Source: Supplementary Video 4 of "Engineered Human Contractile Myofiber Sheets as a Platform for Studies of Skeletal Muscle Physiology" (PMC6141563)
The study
The authors grow human skeletal muscle myoblasts with human dermal fibroblasts on a surface with 50 µm stripes, transfer the cells to a fibrin gel containing Matrigel, and let them differentiate into a sheet of myofibers. They test how the sheets respond to electrical pulse stimulation (EPS), drugs and repeated stimulation.

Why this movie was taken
To compare two culture histories. Left column (A): 10 days in culture without EPS. Right column (B): 7 days without EPS, then 3 days of repeated EPS (10 V, 1 Hz, 3 ms pulses; 1 h on, 3 h rest). During filming, all sheets receive 1 Hz test pulses. Each column has two panels, labelled Sample A (top, scale bar 200 µm) and Sample B (bottom, wider view, scale bar 500 µm). Phase contrast, no fluorescent marker; the fine lines running roughly left to right are the aligned sheet. The camera recorded at 30 frames/s; no clock is printed, and playback speed and pulse times within the file are not stated.

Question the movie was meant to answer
How do sheets with each culture history behave under the same 1 Hz test stimulation, and do they differ?

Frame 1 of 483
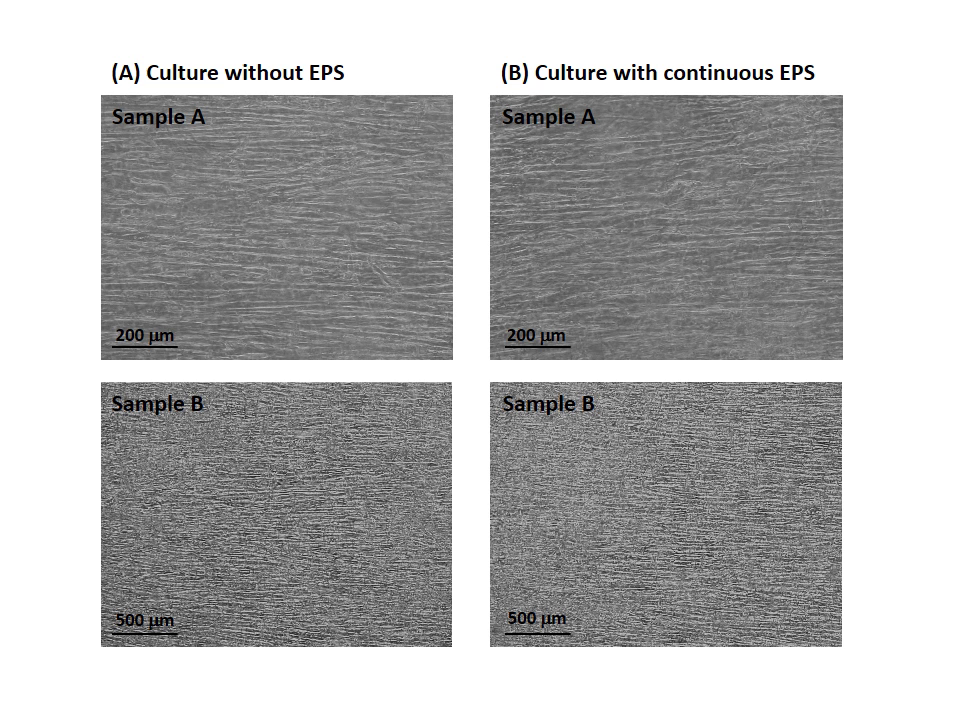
These sheets are human skeletal muscle built outside the body: myoblasts fuse into long, multinucleated myofibers, while the co-cultured dermal fibroblasts probably help deposit matrix and hold the tissue together. The striped surface set the fiber direction before transfer, and the soft fibrin-Matrigel gel should let fibers shorten without tearing loose. In skeletal muscle generally, a pulse depolarizes the fiber membrane, the voltage sensor Cav1.1 opens RyR1 in the sarcoplasmic reticulum, and the released calcium binds troponin, letting myosin pull on actin. SERCA pumps then clear the calcium, and at 1 Hz mature fibers usually have time to relax between twitches. The test asks whether three days of repeated pacing changed that response, perhaps through better-assembled sarcomeres or calcium handling, compared with unpaced sheets of the same age.

In this frame, both histories have produced dense, continuous sheets whose fibers run mostly parallel, so their pulls should add along one axis. A few cells lie off-axis in both closer views, and fibers in the paced one fan slightly, but neither history shows obvious fiber loss or detachment. Similar architecture does not mean similar function: sarcomeres are not resolved here, and one still image cannot show whether any fiber is contracting or at rest.

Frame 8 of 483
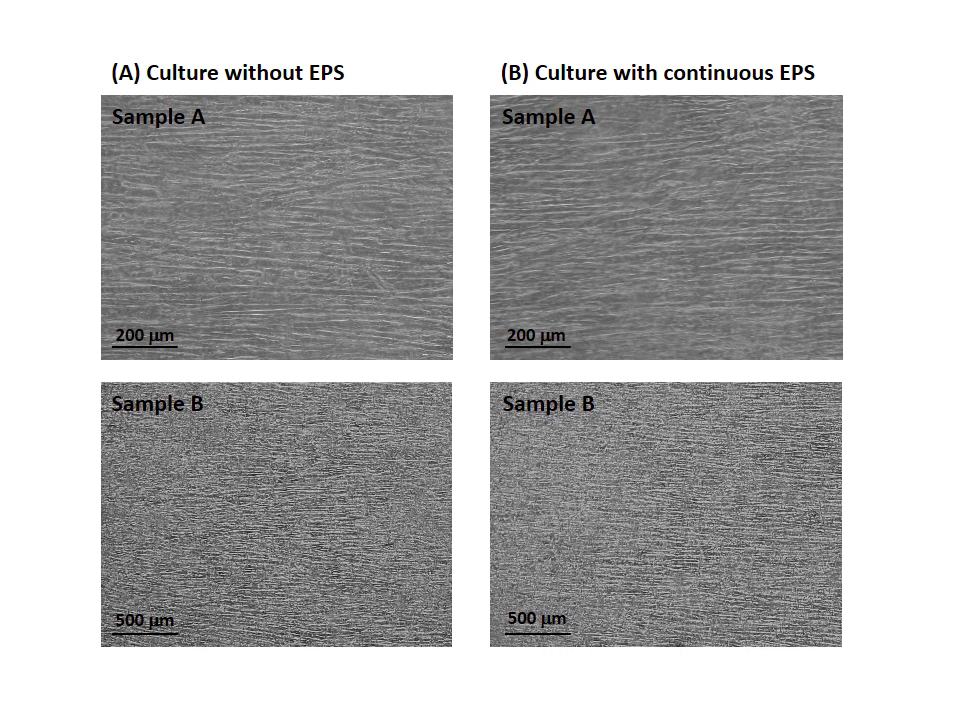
Both sheets in the closer views are relaxing from twitches already under way when filming starts. In the paced one, fibers hold for about three frames, then slide back roughly 50 µm along their own axis, carrying the off-axis cell near the center with them. Neighboring fibers move together, as expected if troponin is switching many thin filaments off at once and stretched gel and matrix recoil. Nearly the whole field slides the same way, so some fibers here are probably towed by a region that shortened more strongly outside the view.

The unpaced closer sheet relaxes too, with less travel: its fibers return about 25 µm along their axis and about 13 µm sideways. The unpaced wider sheet meanwhile contracts. Its fibers are pulled nearly 30 µm at one end and only a few micrometers at the other within about three frames, and the whole sheet shifts about 17 µm sideways. The paced wider sheet recoils some 40 µm in both directions. All four sheets are therefore moving, at different phases; pulse timing evidently differs between recordings.

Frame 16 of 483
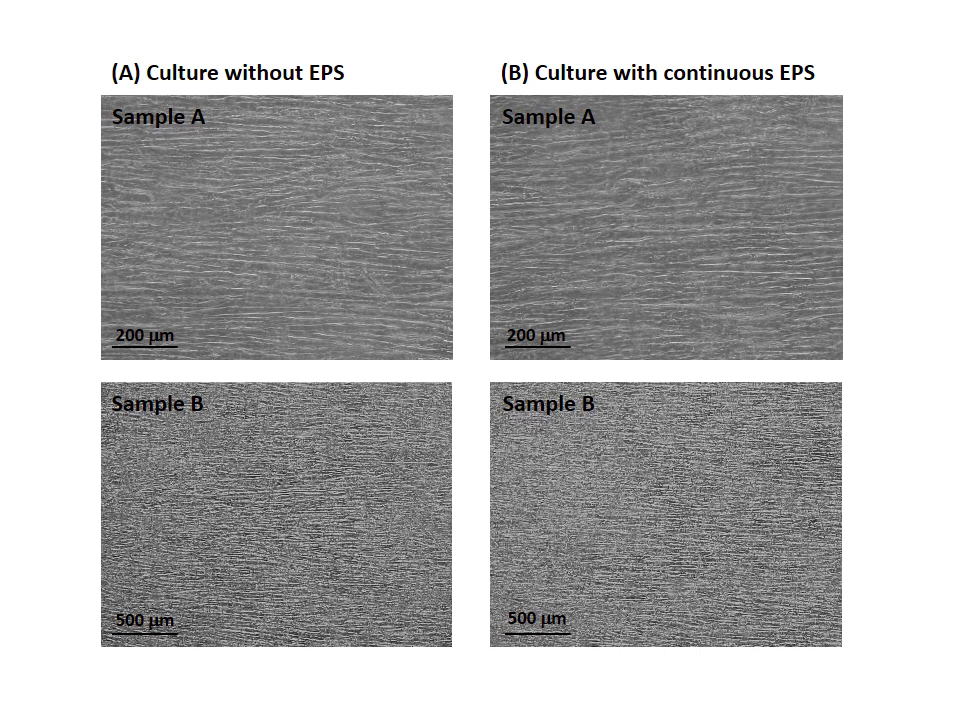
The paced sheet in the closer view completes its relaxation. Its fibers and the off-axis cell near the center slide back another 100 µm along the fiber axis, about half the scale-bar length. Most of the travel comes early and then slows to a creep, while fine detail sharpens again. In skeletal muscle generally, SERCA returns calcium to the sarcoplasmic reticulum, troponin switches the thin filament off, and myosin lets go. The return itself is probably elastic recoil of stretched gel, matrix and fiber proteins such as titin, with viscous drag slowing its end. Neighboring fibers return together without visible tearing, so the soft gel tolerates this large movement.

The unpaced closer sheet recoils with the same decelerating shape but only about 20 µm along its fibers, plus a sideways drift of about 13 µm. The unpaced wider sheet lets go of the twitch it has just made and is almost at rest. The paced wider sheet also finishes a much larger return, with most of its movement across the fibers, probably because the whole gel shifts sideways. Both histories thus relax fully between pulses.

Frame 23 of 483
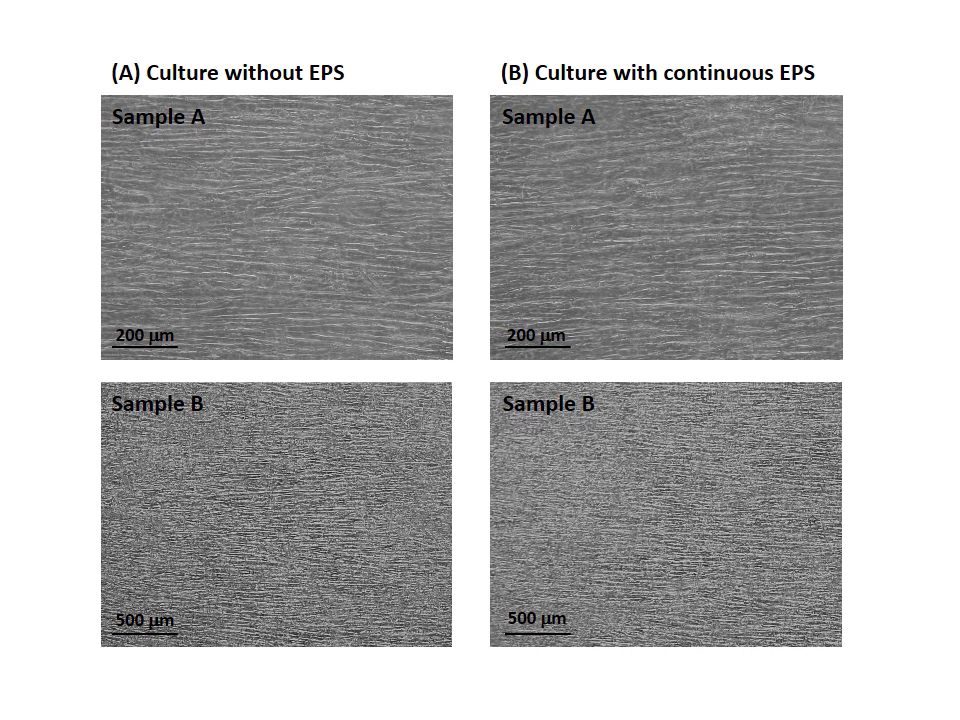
The paced sheet in the closer view is now between twitches. Its fibers and the off-axis cell near the center creep the last few micrometers and stop, so recoil has finished. At 1 Hz, this pause would fit calcium having fallen low enough for the fibers to rest before the next pulse, although calcium is not measured here. Both unpaced sheets rest in the same way, their last few micrometers of recoil fading to none.

The paced wider sheet stays still until the last frame, when its fibers begin to move along their axis by about 10 µm at one end and the texture there softens. This is the start of a contraction, with sarcomeres shortening quickly and blurring the end that travels furthest. Its pull begins while the other three sheets are quiet, so pulses cannot be assumed to coincide across recordings. Absence of movement at this moment says nothing about contractile ability; it only shows that a sheet is between pulses.

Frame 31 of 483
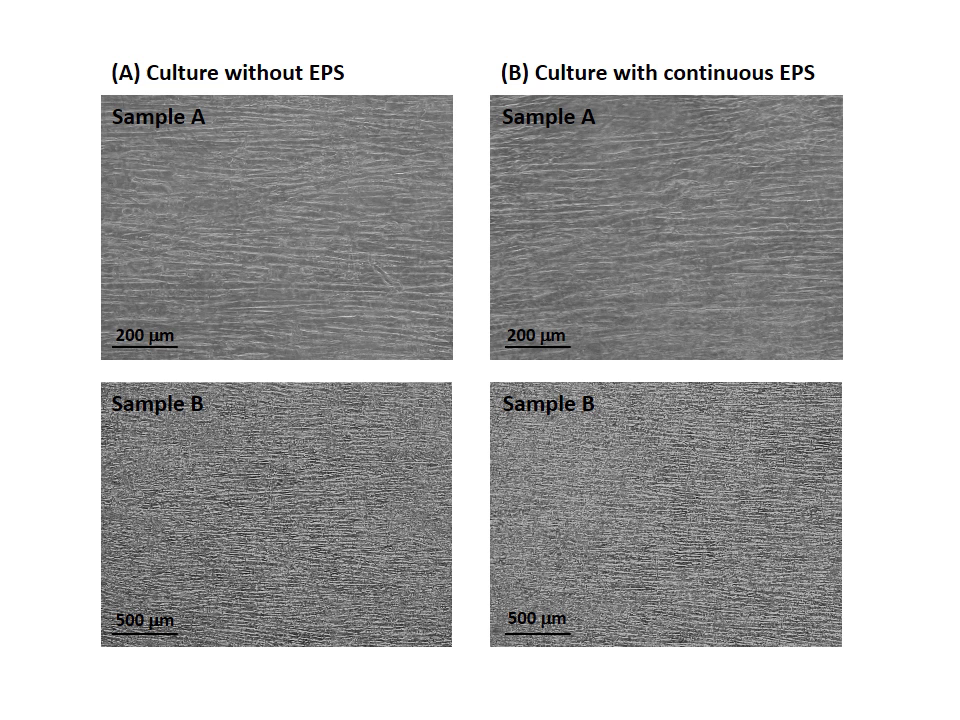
Both closer sheets twitch, the unpaced one first. From about frame 25, the unpaced fibers are drawn along their axis by 30 to 53 µm and sideways by about 30 µm within five frames, carrying the oblique cell with them. Fibers at one end travel further than those at the other, so the tissue between them shortens locally by about 3%: this is contraction, not only tilt or focus change.

The paced closer sheet follows about three frames later. Its fibers blur into streaks along their axis, and the off-axis cell near the center moves about 150 µm within four frames, in the direction opposite to its earlier recoil. This onset is more abrupt than the return, as expected if calcium release through RyR1 activates many fibers nearly together, while SERCA uptake and viscoelastic recoil take longer.

The paced wider sheet pulls about 100 µm along its fibers at one end and roughly 45 µm toward the other, peaking near frame 27. That axial pull then begins to ease while a sideways shift of about 90 µm is still peaking, so the muscle stroke and the gel's swing are not in step. The unpaced wider sheet rests.

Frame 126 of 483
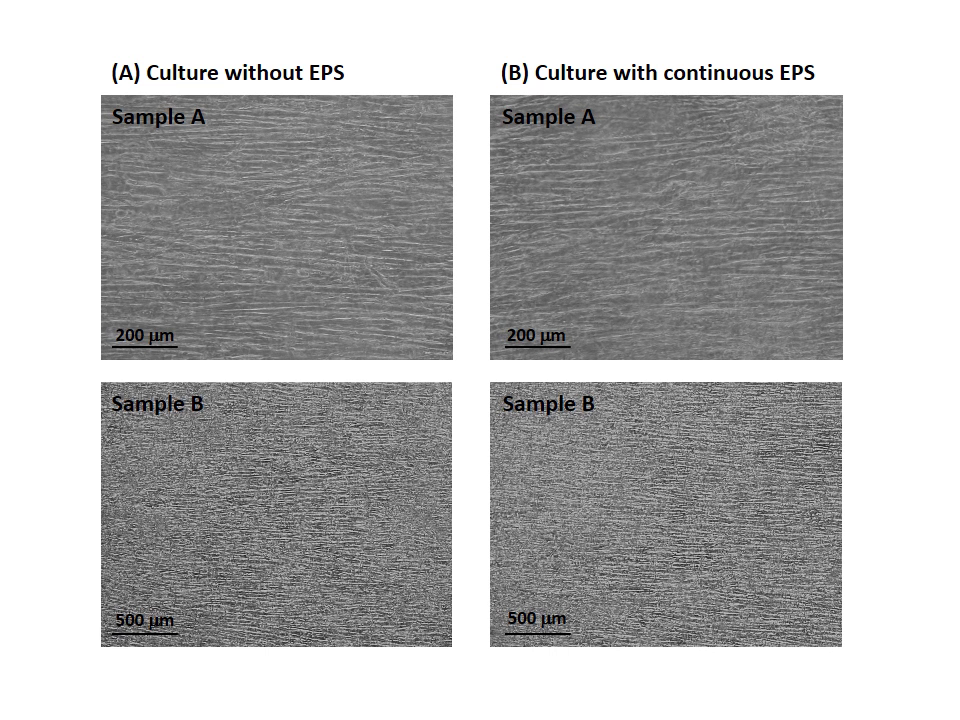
All four sheets keep a regular twitch, one about every 30 frames, fitting one contraction per 1 Hz pulse at 30 frames/s. The paced closer sheet completes three more pulls. Each carries the off-axis cell roughly 150 µm in three to four frames; the fibers stay near peak for about a fifth of a second, recoil over about eight frames, and rest. The hold probably reflects myosin staying active until SERCA lowers calcium. The cell returns to nearly the same rest position, so no lasting stretch is evident.

The unpaced closer sheet also completes three more twitches, each moving its fibers 30 to 53 µm along their axis and about 30 µm sideways. The unpaced wider sheet twitches four times, by up to 30 µm at one end and less than 10 µm at the other. The paced wider sheet pulls three times, reaching about 100 µm at one end, with a sideways swing of about 90 µm. Unpaced fibers therefore have working excitation-contraction coupling; the paced sheets simply move further. At this frame the paced closer and unpaced wider sheets are near peak, while the other two are recoiling.

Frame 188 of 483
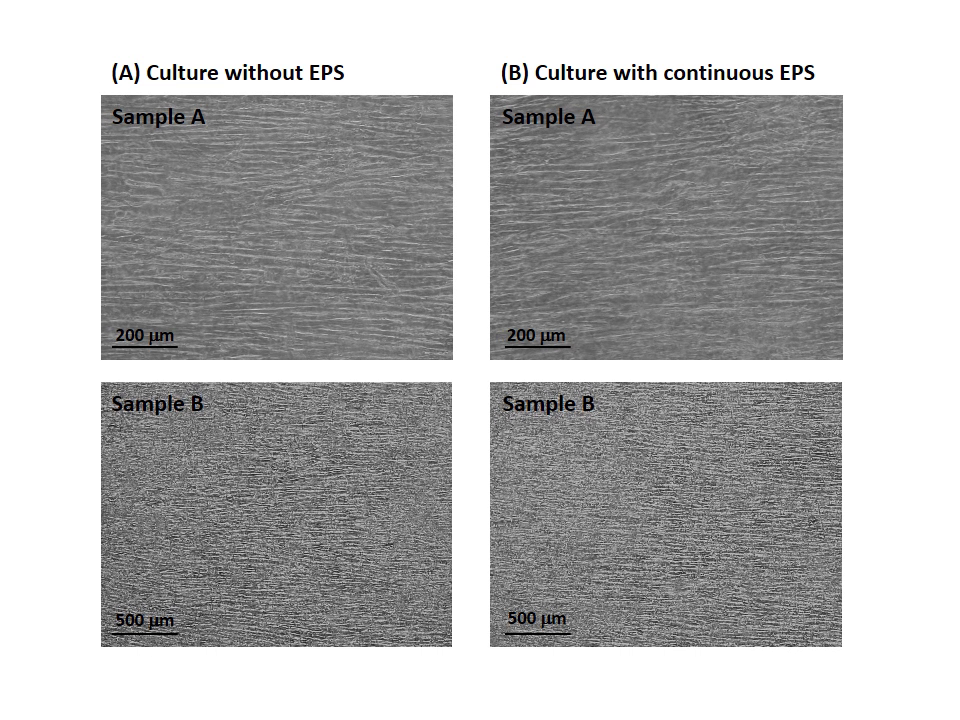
The sheets reach the end of the independent evidence: each clip holds only about six twitches. The paced closer sheet makes its fifth and sixth pulls here, still about 150 µm, within 3% of the first complete one. Its fibers therefore probably restore membrane potential and refill calcium stores between pulses, and each twitch relaxes before the next, without summation. The early fast recoil probably reflects stretched gel and matrix springing back as cross-bridges detach; viscous drag would slow the end.

The unpaced closer sheet also twitches twice more, with travel about 7 to 10% below its first complete twitch, a loss too small and too brief to call fatigue. The wider sheets hold their amplitudes. The unpaced wider sheet's resting position has crept about 7 µm sideways over the six twitches, probably slow gel creep or stage drift.

The paced wider clip then restarts at frame 174 and the other three at frame 183, each returning to its own first frame. The unpaced wider sheet's creep vanishes in one frame for that reason, not through recovery. At frame 188 the paced closer sheet is starting to recoil, exactly as at the start of filming.

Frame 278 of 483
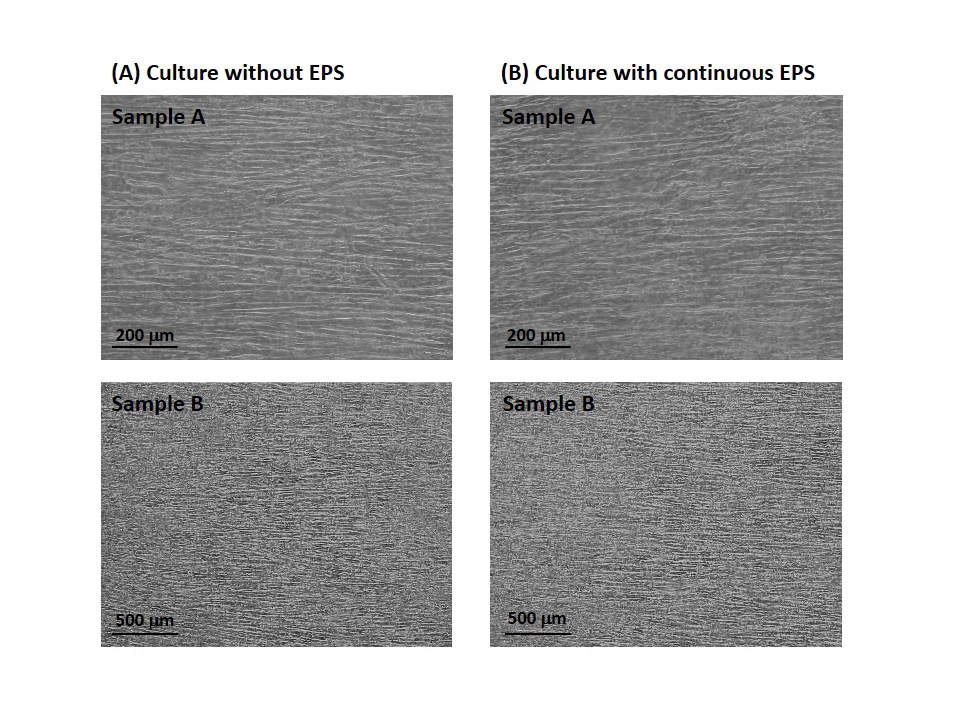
The sheets replay the twitches already seen, so this interval adds no new endurance, but it allows a comparison of their shape. In every sheet the axial pull is mostly over in about three frames, a tenth of a second, and recoil takes longer: about six or seven frames in the unpaced wider sheet, eight in the paced closer one, ten to fourteen in the unpaced closer one and about fifteen in the paced wider one. Fast pulls fit near-synchronous sarcoplasmic reticulum release; slower recoil fits SERCA uptake working against viscous gel. Recoil times do not sort by culture history, so the movie does not show that pacing sped or slowed relaxation.

The paced closer fibers are again near peak, their excursion about 150 µm against roughly 30 to 50 µm in the unpaced closer sheet. Fast skeletal muscle can potentiate over repeated pulses as myosin light chains become phosphorylated; six distinct twitches show no build-up, though displacement is only an indirect guide to force. Both unpaced sheets twitch through this interval. At this frame the unpaced closer one is recoiling and the unpaced wider one is near its peak.

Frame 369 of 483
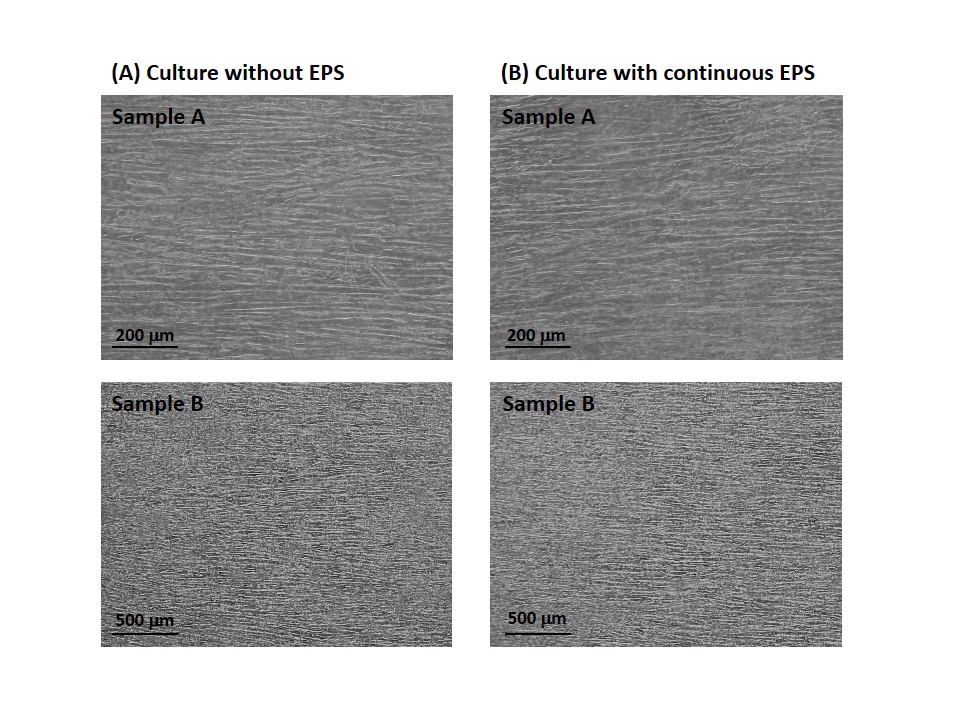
The paced closer sheet twitches on, but resistance to fatigue cannot be read from it: these are the same six seconds of muscle, restarting at frame 365. In another human engineered muscle, ten minutes of repeated tetanic stimuli were needed to cut force by about half (PMC11464147), so six single twitches at 1 Hz would hardly challenge ATP supply or the Na⁺/K⁺ pump. What these cycles do show is that the fibers return close to the same rest position each time, so the matrix recoils elastically without clear slack over six pulls.

The unpaced closer sheet keeps contracting too. Fibers at one end move about 50 µm and those at the other about 30 µm in the same direction, so it is being drawn toward one side; an even pull from both sides does not explain its smaller travel. The unpaced wider sheet twitches by up to about 30 µm. The paced wider sheet makes large strokes in this interval and, at its own restart, jumps from rest into mid-recoil without any muscle event. At this frame it is beginning another pull, as the paced closer sheet begins to recoil.

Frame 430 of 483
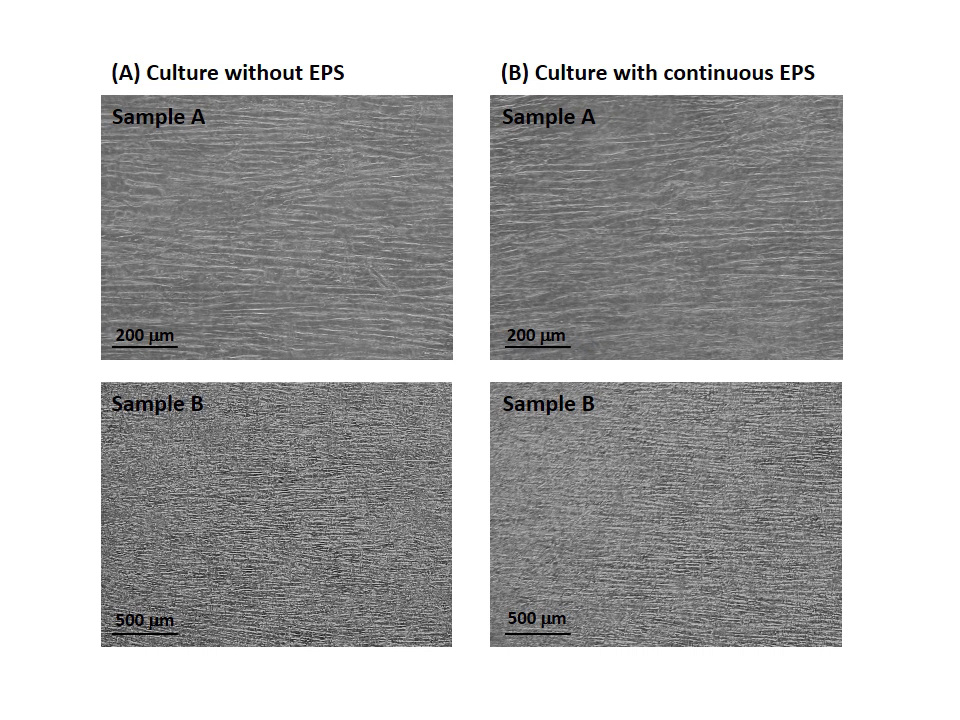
All four sheets go through about two more twitches of the repeated clips. The paced closer fibers have just left peak at this frame; each recoil again takes about eight frames and each pull only a few. Every pulse starts from a rest position regained, so each probably activates a similar share of the myosin from a relaxed state.

The paced wider sheet softens at one end twice, 30 frames apart, each time as its fibers pull. The softened end is also the end that travels furthest, about 100 µm against roughly 45 µm toward the other, so uneven strain with motion blur explains the one-sidedness, and anchorage may set which end moves. Its pulls now fall after the closer sheet's rather than before them. That shift comes from its clip restarting nine frames sooner on each pass, not from any change in pacing or excitability.

The unpaced sheets twitch at the same 1 Hz rate with smaller travel. Fewer or less mature sarcomeres, or weaker excitation-contraction coupling, could explain this, but so could a different distance from the anchored edge; none is measured.

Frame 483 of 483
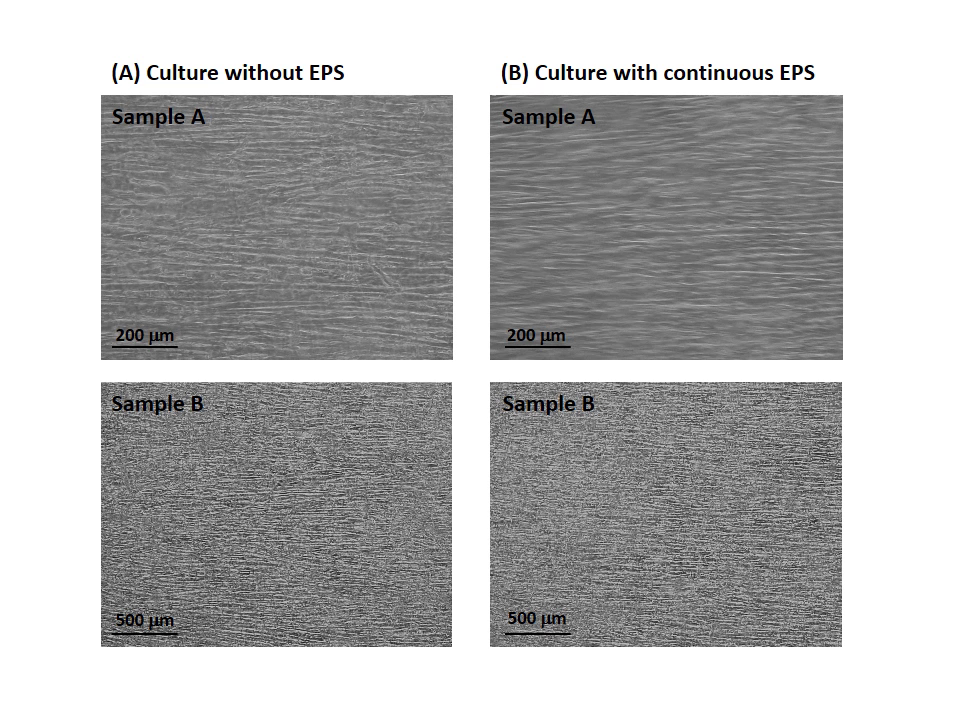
The paced sheet in the closer view is caught starting another pull as the movie ends, its fibers blurred and the off-axis cell about a third of the way through its stroke. One cycle earlier the same stroke carried that cell about 150 µm before the fibers held, recoiled over about eight frames and rested for over a third of the cycle. The unpaced closer sheet, whose pulls start about three frames sooner, is already near its peak. Both wider sheets are at or near rest, the paced one having pulled again 30 frames after its previous stroke.

Both culture histories therefore respond to the 1 Hz pulses, and the paced sheets move further. In the closer views fibers travel about 130 to 160 µm against 30 to 53 µm; in the wider views, up to about 100 µm against 30 µm. Shortening within the filmed fields differs less in the closer pair, roughly 4.5% against 3%, and more in the wider pair, roughly 3% against 1%. In cultured myotubes elsewhere, electrical stimulation accelerates sarcomere assembly (reviewed in PMC4650824), a plausible cause here, but anchorage, filmed region and sample variation could contribute, and force was not measured in this movie.

